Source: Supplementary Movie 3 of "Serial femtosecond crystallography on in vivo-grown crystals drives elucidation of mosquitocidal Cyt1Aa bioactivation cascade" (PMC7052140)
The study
The authors examine Cyt1Aa, a crystalline protein toxin made by the bacterium Bacillus thuringiensis israelensis, from its crystal structure to its action on membranes. Part of the work films cultured insect (Sf21) and mouse (NIH 3T3 fibroblast) cells bathed in fluorescent dextran, with or without activated toxin.

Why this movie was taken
It is the no-toxin control for the NIH cells; its partner movie adds 400 nM activated Cyt1Aa. Live NIH cells, which are adherent, are in a solution of FITC-dextran of 1.4 nm radius (green; 4.5 mg/mL is the concentration given in the methods). Green shows where the dextran is; no other label is described. Laser scanning confocal microscope, 488 nm excitation, one panel. The printed clock runs from 00 h 00 min to 00 h 24 min; the methods give about 1.2 frames per second in stacks of 100 and a total of 20 min. The displayed frames may not be evenly spaced. No scale is given.

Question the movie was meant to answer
Without toxin, how do the cell's shape and the distribution of dextran inside and outside it behave over time?

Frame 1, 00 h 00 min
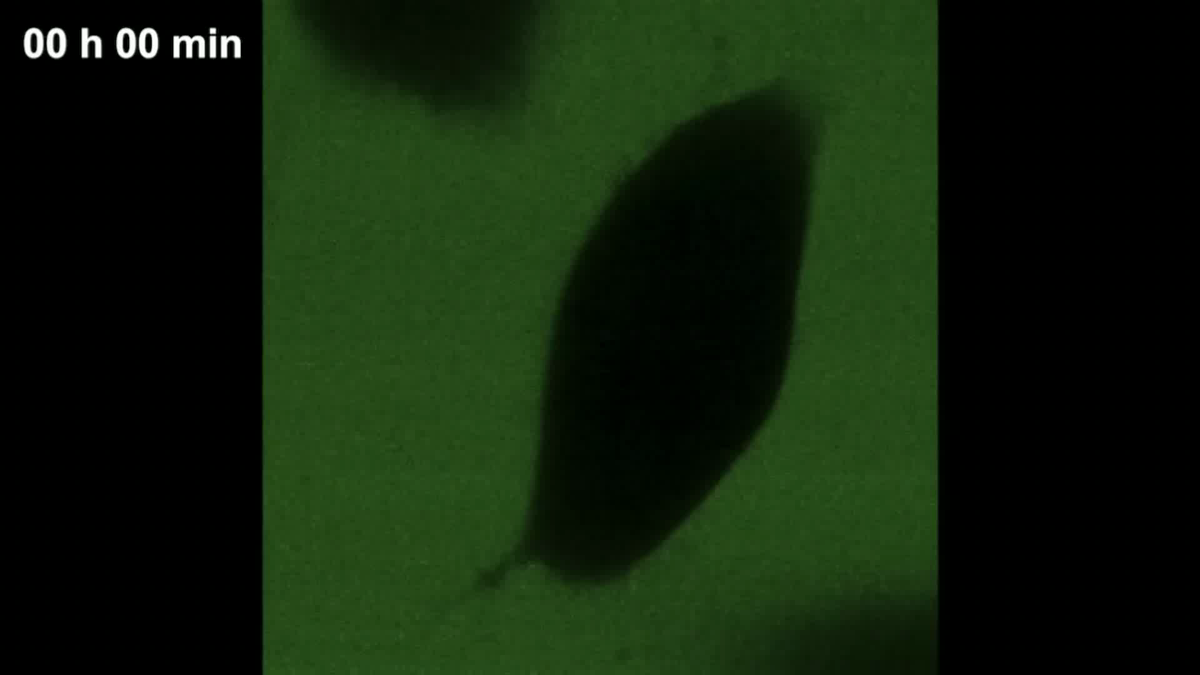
The fibroblast's plasma membrane is keeping FITC-dextran out: the medium fluoresces evenly around the cell, while its interior is almost black, nucleus and cytoplasm alike. The cell itself is unlabelled and appears only as the volume that the dextran cannot enter.

A lipid bilayer is essentially impermeable to a hydrophilic sugar polymer of 1.4 nm radius, and ion channels are too narrow to pass it. An intact cell should therefore admit it only by endocytosis, which would confine it to vesicles. Membrane damage or sufficiently large pores would instead let it spread through the cytosol. Pumps and channels also hold ion balance and volume steady, while the actin cortex and adhesions maintain shape, so swelling or blebbing would be a second sign of injury. This control tests whether dextran, illumination and time alone disturb either barrier or shape, giving the baseline for activated Cyt1Aa.

At the start the cell is elongated and smooth-edged, as expected of an attached fibroblast, with a thin process, probably a retraction fibre or adhesive extension, leaving one pole. No blebs or dextran-filled vesicles are visible. Two partly visible neighbours also exclude dextran; their softer borders probably reflect cell surfaces sloping through the optical section.

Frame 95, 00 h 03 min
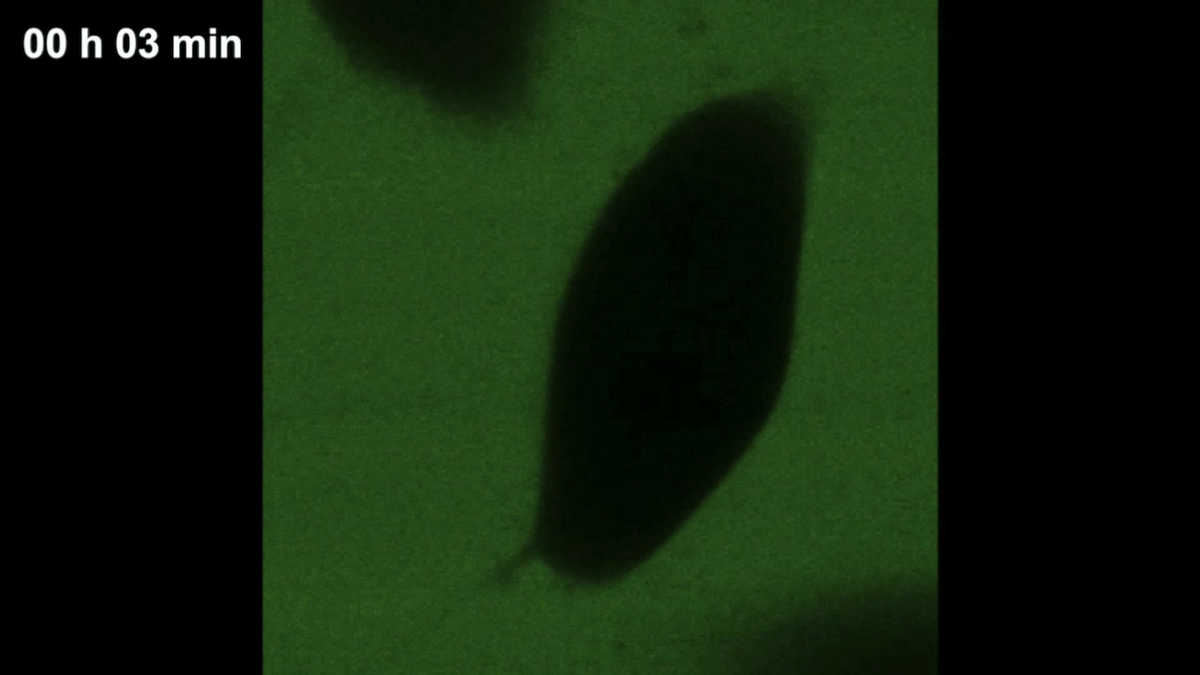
The fibroblast's plasma membrane still holds back the dextran after three minutes: the cytosol and nucleus stay almost black beside steadily fluorescent medium. A polymer this small should diffuse across cytoplasm within seconds to tens of seconds, so any substantial entry would appear as a general rise in fluorescence rather than a lasting local patch. Its absence argues against large or numerous membrane openings, though a very slow leak could still be too faint to see. No dextran-filled vesicles are evident, so any endocytic uptake remains below what this display reveals.

The cell keeps its elongated form without swelling or blebbing, but its edge is not static. The pole opposite the thin process becomes slightly blunter, and the process looks shorter by the end. Mild actomyosin-driven retraction, normal in living fibroblasts, probably explains this, although a small focal shift could contribute. Either way, the outline changes modestly while the membrane barrier holds.

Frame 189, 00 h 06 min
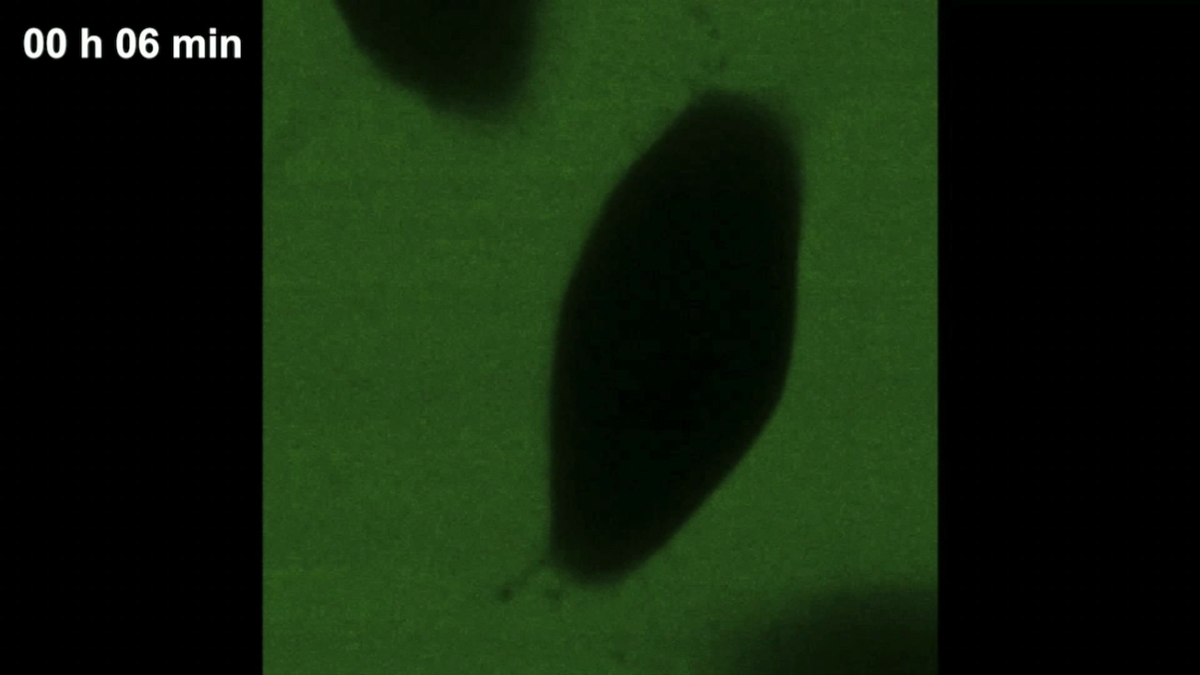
The fibroblast is slowly drawing in its ends while its membrane remains closed to dextran. Both poles narrow gradually, and the cell edge beside the thin process withdraws slightly. The process thins from a tapered stub to a fine strand ending in a small knob, and another knob appears near the same pole. Because the tip stays almost in place as the cell body recedes, this supports a retraction fibre over an advancing protrusion. Probably actomyosin tension pulls the cortex inward while the tip remains stuck to the substrate, drawing membrane into a thin tether. The knobs could be residual adhesions or swellings on fibres; a slight focal shift could also make the strand look thinner and the poles narrower.

The cytosol and nucleus show no rise in fluorescence, and the cell neither swells nor blebs. These modest edge changes therefore occur without detectable membrane opening, unlike the dextran entry expected from large pores.

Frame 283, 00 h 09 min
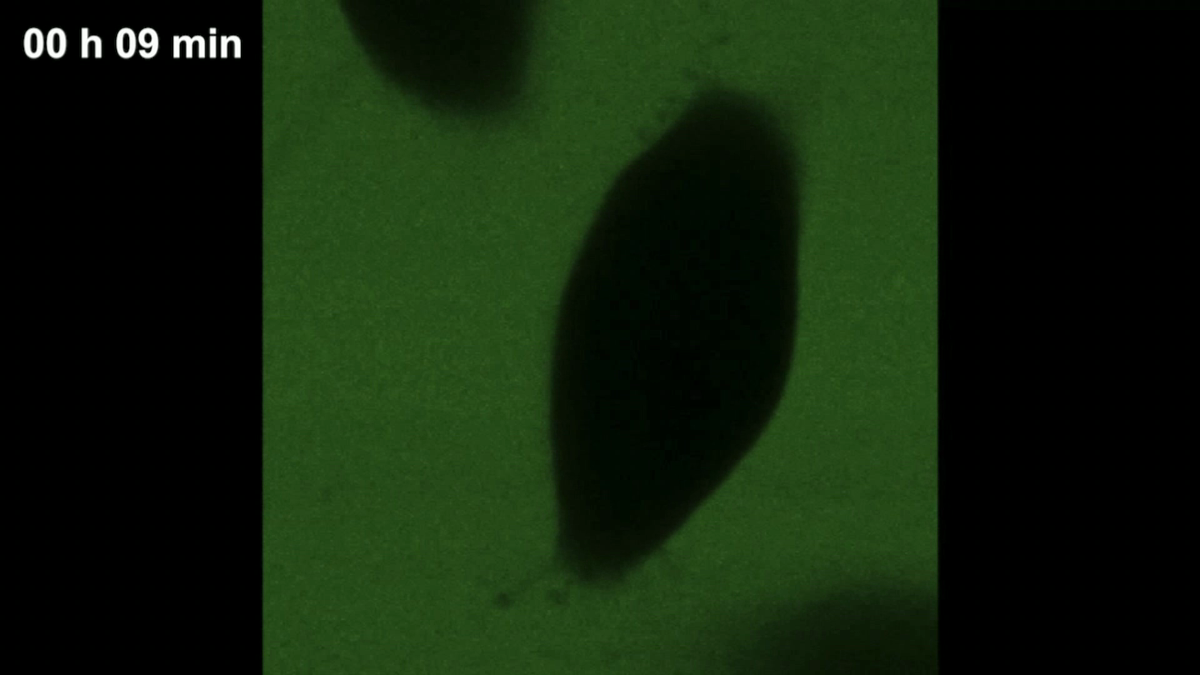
The fibroblast continues to pull in its margins slowly at both ends, and its membrane still excludes dextran, with no rise in the cytosol or nucleus after nine minutes. At the pole with the thin process, the cell edge recedes slightly while the two knobs stay almost in place and the strand joining them to the cell becomes fainter. Fixed tips with a receding body strengthen the reading of retraction fibres held by residual adhesions; the strand may be thinning under tension or leaving the optical section.

At the opposite pole, one flank flattens and becomes slightly concave, and fine, short dextran-excluding projections gradually become visible beside it. They are probably also retraction fibres left as the cortex contracts between adhesion sites, though filopodia would look similar here. Local inward bending is the reverse of the swelling expected from osmotic injury, and no blebs form. The cell therefore remodels its edge modestly without detectable loss of its barrier.

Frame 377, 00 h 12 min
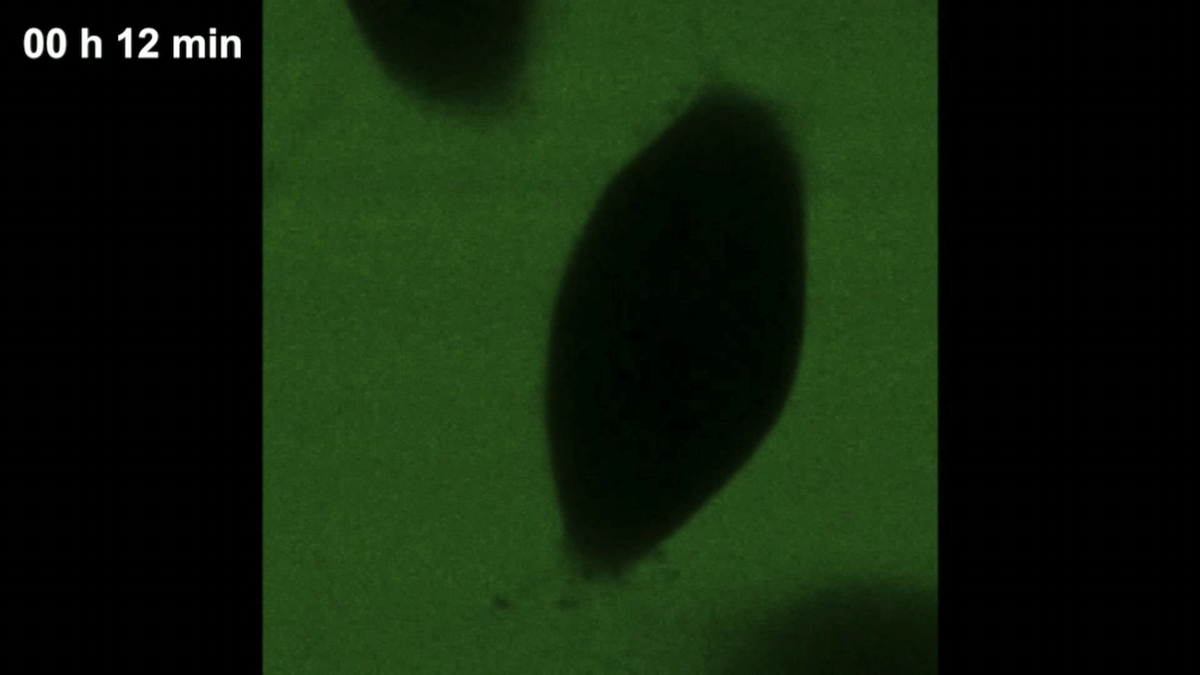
The fibroblast is starting to broaden through its middle behind a membrane that still excludes dextran. After staying almost constant for nine minutes, its width now grows steadily, by about 5 percent, as both flanks move outward. The pole beside the knobs also looks more tapered, but it steps back at once just before ten minutes, as both neighbours shrink in section. Three cells changing together probably reflects a small focus change at a join between image stacks. The pole then holds its position, so active pulling-in there is not established.

The steady widening is different in kind. Early rounding, as cortical tension thickens a loosening cell, or mild water uptake could produce it; one optical section cannot measure volume.

The outer knob stays almost in place although its strand is now barely visible, consistent with a residual adhesion. Short projections beside this pole become clearer. At the opposite pole a row of small spots persists along the flank and the tip gains a soft fringe.

The cytosol and nucleus remain dark after twelve minutes, so this reshaping occurs without detectable dextran entry.

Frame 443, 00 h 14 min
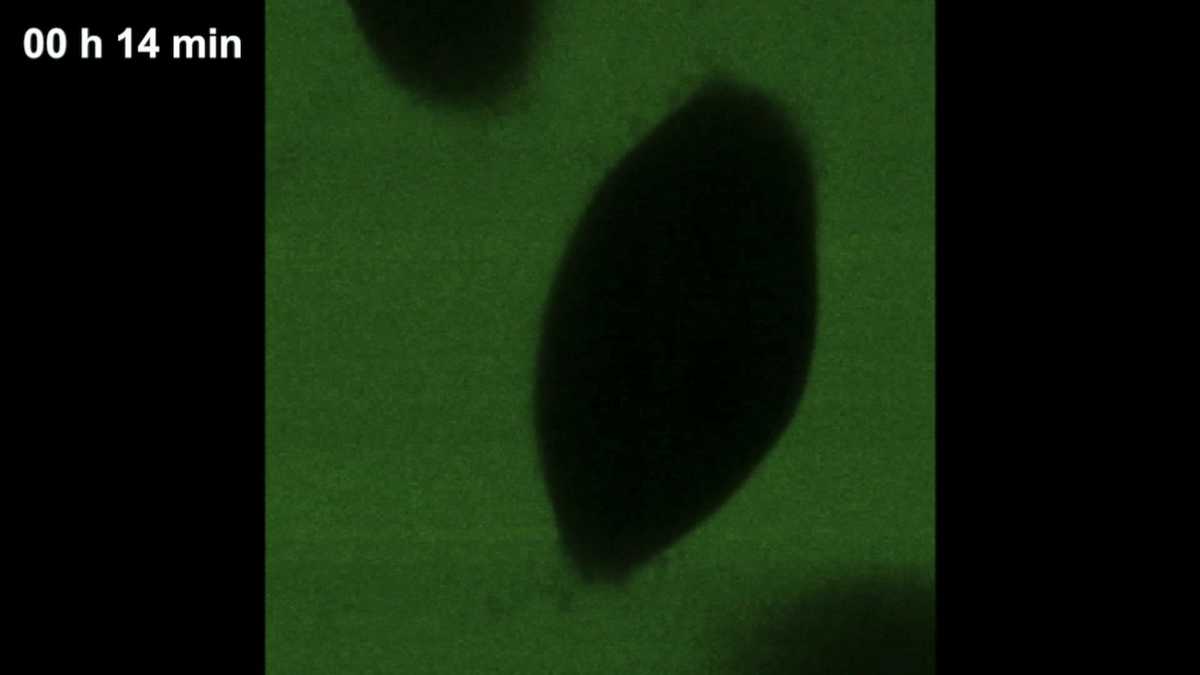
The fibroblast is widening faster while its membrane still keeps dextran out. The mid-body broadens by a little under a tenth overall: about 5 percent gradually, then about 3 percent in a sudden step. Both poles also move outward, so the cell lengthens slightly instead of shortening. Growth in width and length together does not look like ends being pulled in; mild swelling, or rounding in which thin margins thicken and rise into the optical section, fits better.

The sudden step is probably not a cell event. It falls at a join between image stacks, and the parts of both neighbours in view enlarge at the same moment, as expected of a small refocus. The outer knob was already fading before this step, so the optical section was probably drifting away from it, and its fading is not evidence that an adhesion released. Such drift could contribute to the gradual widening too, and a single section cannot establish a volume increase.

The flanks stay smooth, without blebs, and the cytosol and nucleus remain dark at fourteen minutes. Whatever part of the shape change is real, it has not come with detectable dextran entry.

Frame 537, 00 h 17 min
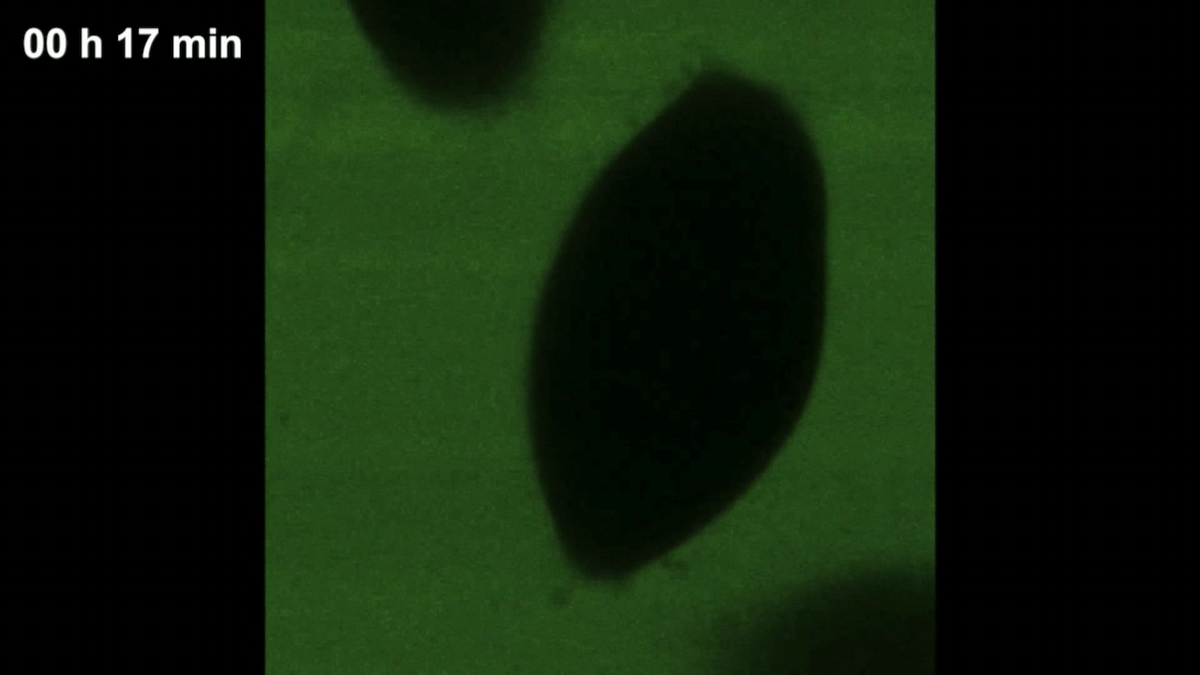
The fibroblast keeps widening while its membrane still excludes dextran. Its mid-body broadens gradually on both flanks, by roughly 6 to 7 percent. The long flank running to the narrower pole bows outward, while the cell's length barely changes. This could be continued rounding, with weakening adhesion or rising cortical tension drawing the cell into a thicker, less spread shape, or mild water uptake that stretches the flanks outward.

Small dextran-excluding spots beside both poles, probably adhesion remnants or retraction fibres, remain visible or sharpen, although the outermost one fades. Refocusing away from the substrate therefore looks less likely as the main cause than at fourteen minutes. Both neighbours also seem to enlarge slightly, so slow focal drift or a shared stress such as cooling, light or changing osmolarity remains possible.

The flanks stay smooth without blebs, and cytosol and nucleus show no fluorescence rise, so this widening occurs without detectable dextran entry. Modest widening alone is thus not specific to toxin.

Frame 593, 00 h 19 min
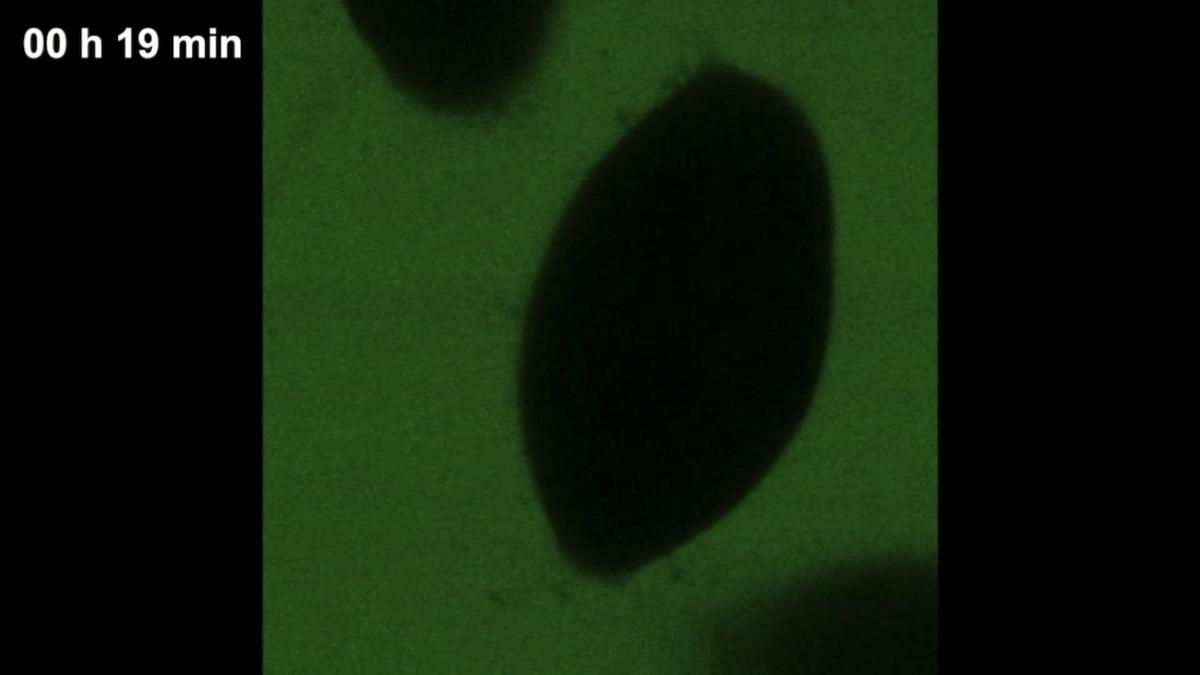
The fibroblast is still broadening without letting in dextran: cytosol and nucleus stay as dark at nineteen minutes as at the start. Its mid-body widens by roughly 5 percent, about half slowly and the rest in a small late step, while its length hardly changes. The slow part again fits mild swelling or cortical rounding. The sudden step falls at a join between image stacks, and both neighbours enlarge with it, most clearly the one near the narrower pole. It is therefore probably a small refocus, not a burst of swelling.

The outermost knob, which had faded by seventeen minutes, becomes distinct again in nearly the same place, so that fading was probably a loss of focus rather than detachment. Its position suggests the cell keeps some substrate anchorage there while its body reshapes. Spots at the opposite pole also sharpen, and with the refocus a new small dextran-excluding spot becomes visible against the long flank. Because they touch the cell edge, these are probably fine projections or small surface bodies. Both flanks are otherwise smooth, so a modest change in outline continues behind an intact barrier.

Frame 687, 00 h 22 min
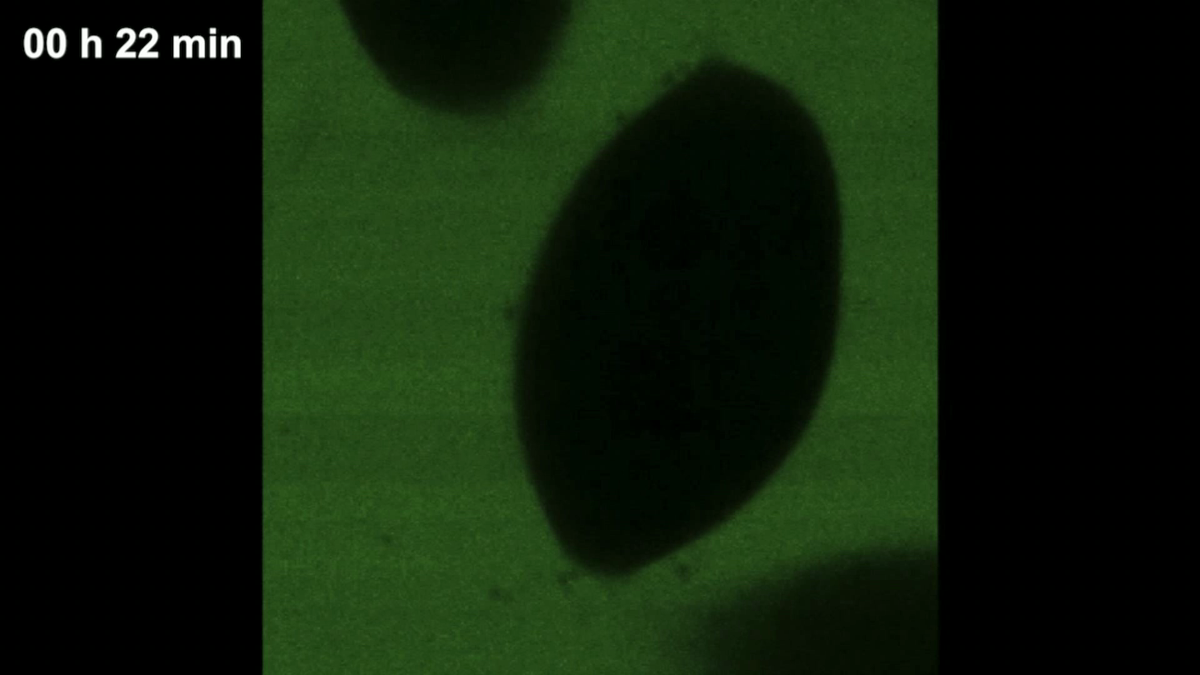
The fibroblast continues to widen steadily behind a membrane that still excludes dextran. Its mid-body gains another 4 to 5 percent, spread gradually over both flanks, while its length barely changes. Both neighbours expand visibly as well, the parts in view growing by roughly 13 and 24 percent. The outer knob keeps the same position and sharpness throughout, so focus is probably steady and this enlargement is largely real. Three cells enlarging together, without this one shortening, favours a shared cause, such as mild water uptake from changing temperature, illumination or medium, over rounding of a single cell. The neighbours are only partly in view, so spreading or movement could account for some of their growth.

The knob's fixed place also suggests that the narrower pole keeps some anchorage. The small dextran-excluding spot against the long flank darkens and shifts outward slightly with the membrane. It is therefore probably attached to the cell surface, as a fine projection or tiny bleb, and not a fibre tip fixed to the substrate.

No large blebs form, and the cytosol and nucleus show no sustained rise in fluorescence at twenty-two minutes. If the cell is swelling, it is doing so without openings that pass detectable dextran.

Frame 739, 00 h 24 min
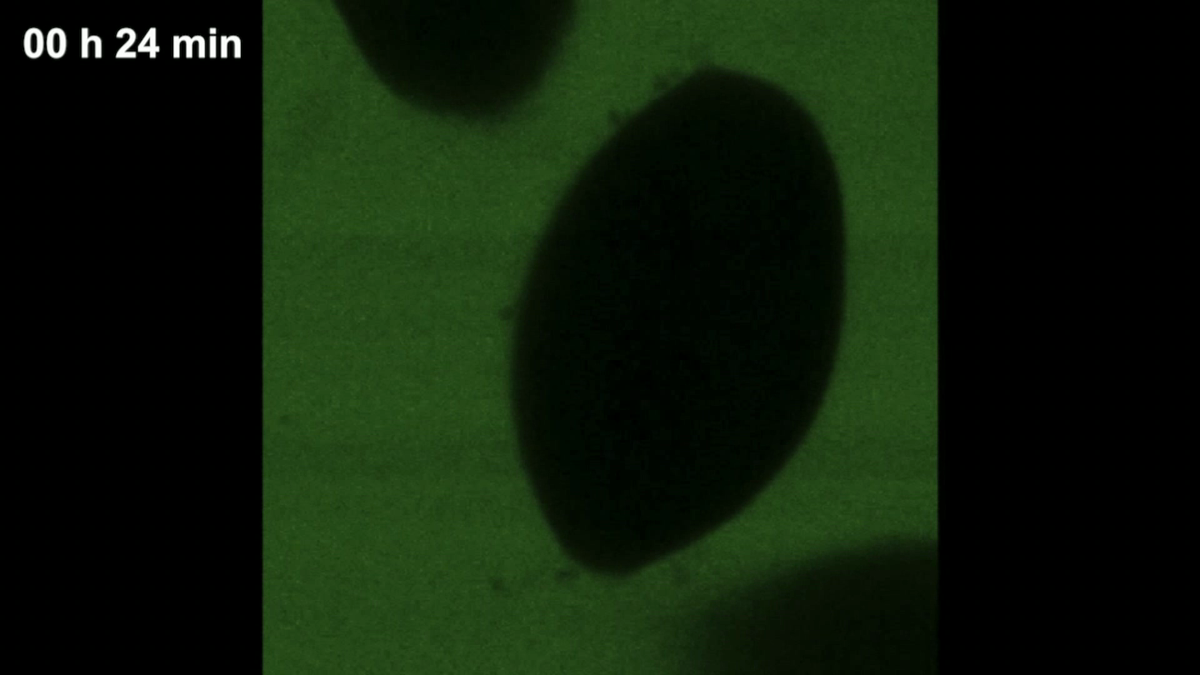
The fibroblast is rounding up at one end while its membrane still keeps dextran out. The pole opposite the outer knob loses its small point and becomes blunt, mostly in one step midway through, shortening the cell by about 1 percent. The spots beside this pole do not jump with the tip, and no stack join falls here, so it looks like a real local retraction, probably cortical tension pulling in a weakly anchored end. A faint fringe persists just beyond the tip and may be what it left behind. The mid-body widens by a further 2 to 3 percent and both neighbours also enlarge, so mild swelling may continue alongside this rounding.

The row of spots along the adjoining flank was present before the tip withdrew and lies against the cell edge, so these are probably surface projections or small attached bodies, not remnants of the former pole. The knobs at the narrower pole stay nearly in place, suggesting some anchorage remains.

The cytosol and nucleus remain dark and no large blebs form. Over 24 minutes without toxin, the cell has become clearly broader and rounder, yet its barrier has held. Dextran entry is therefore a more specific sign of Cyt1Aa damage than a change in outline.

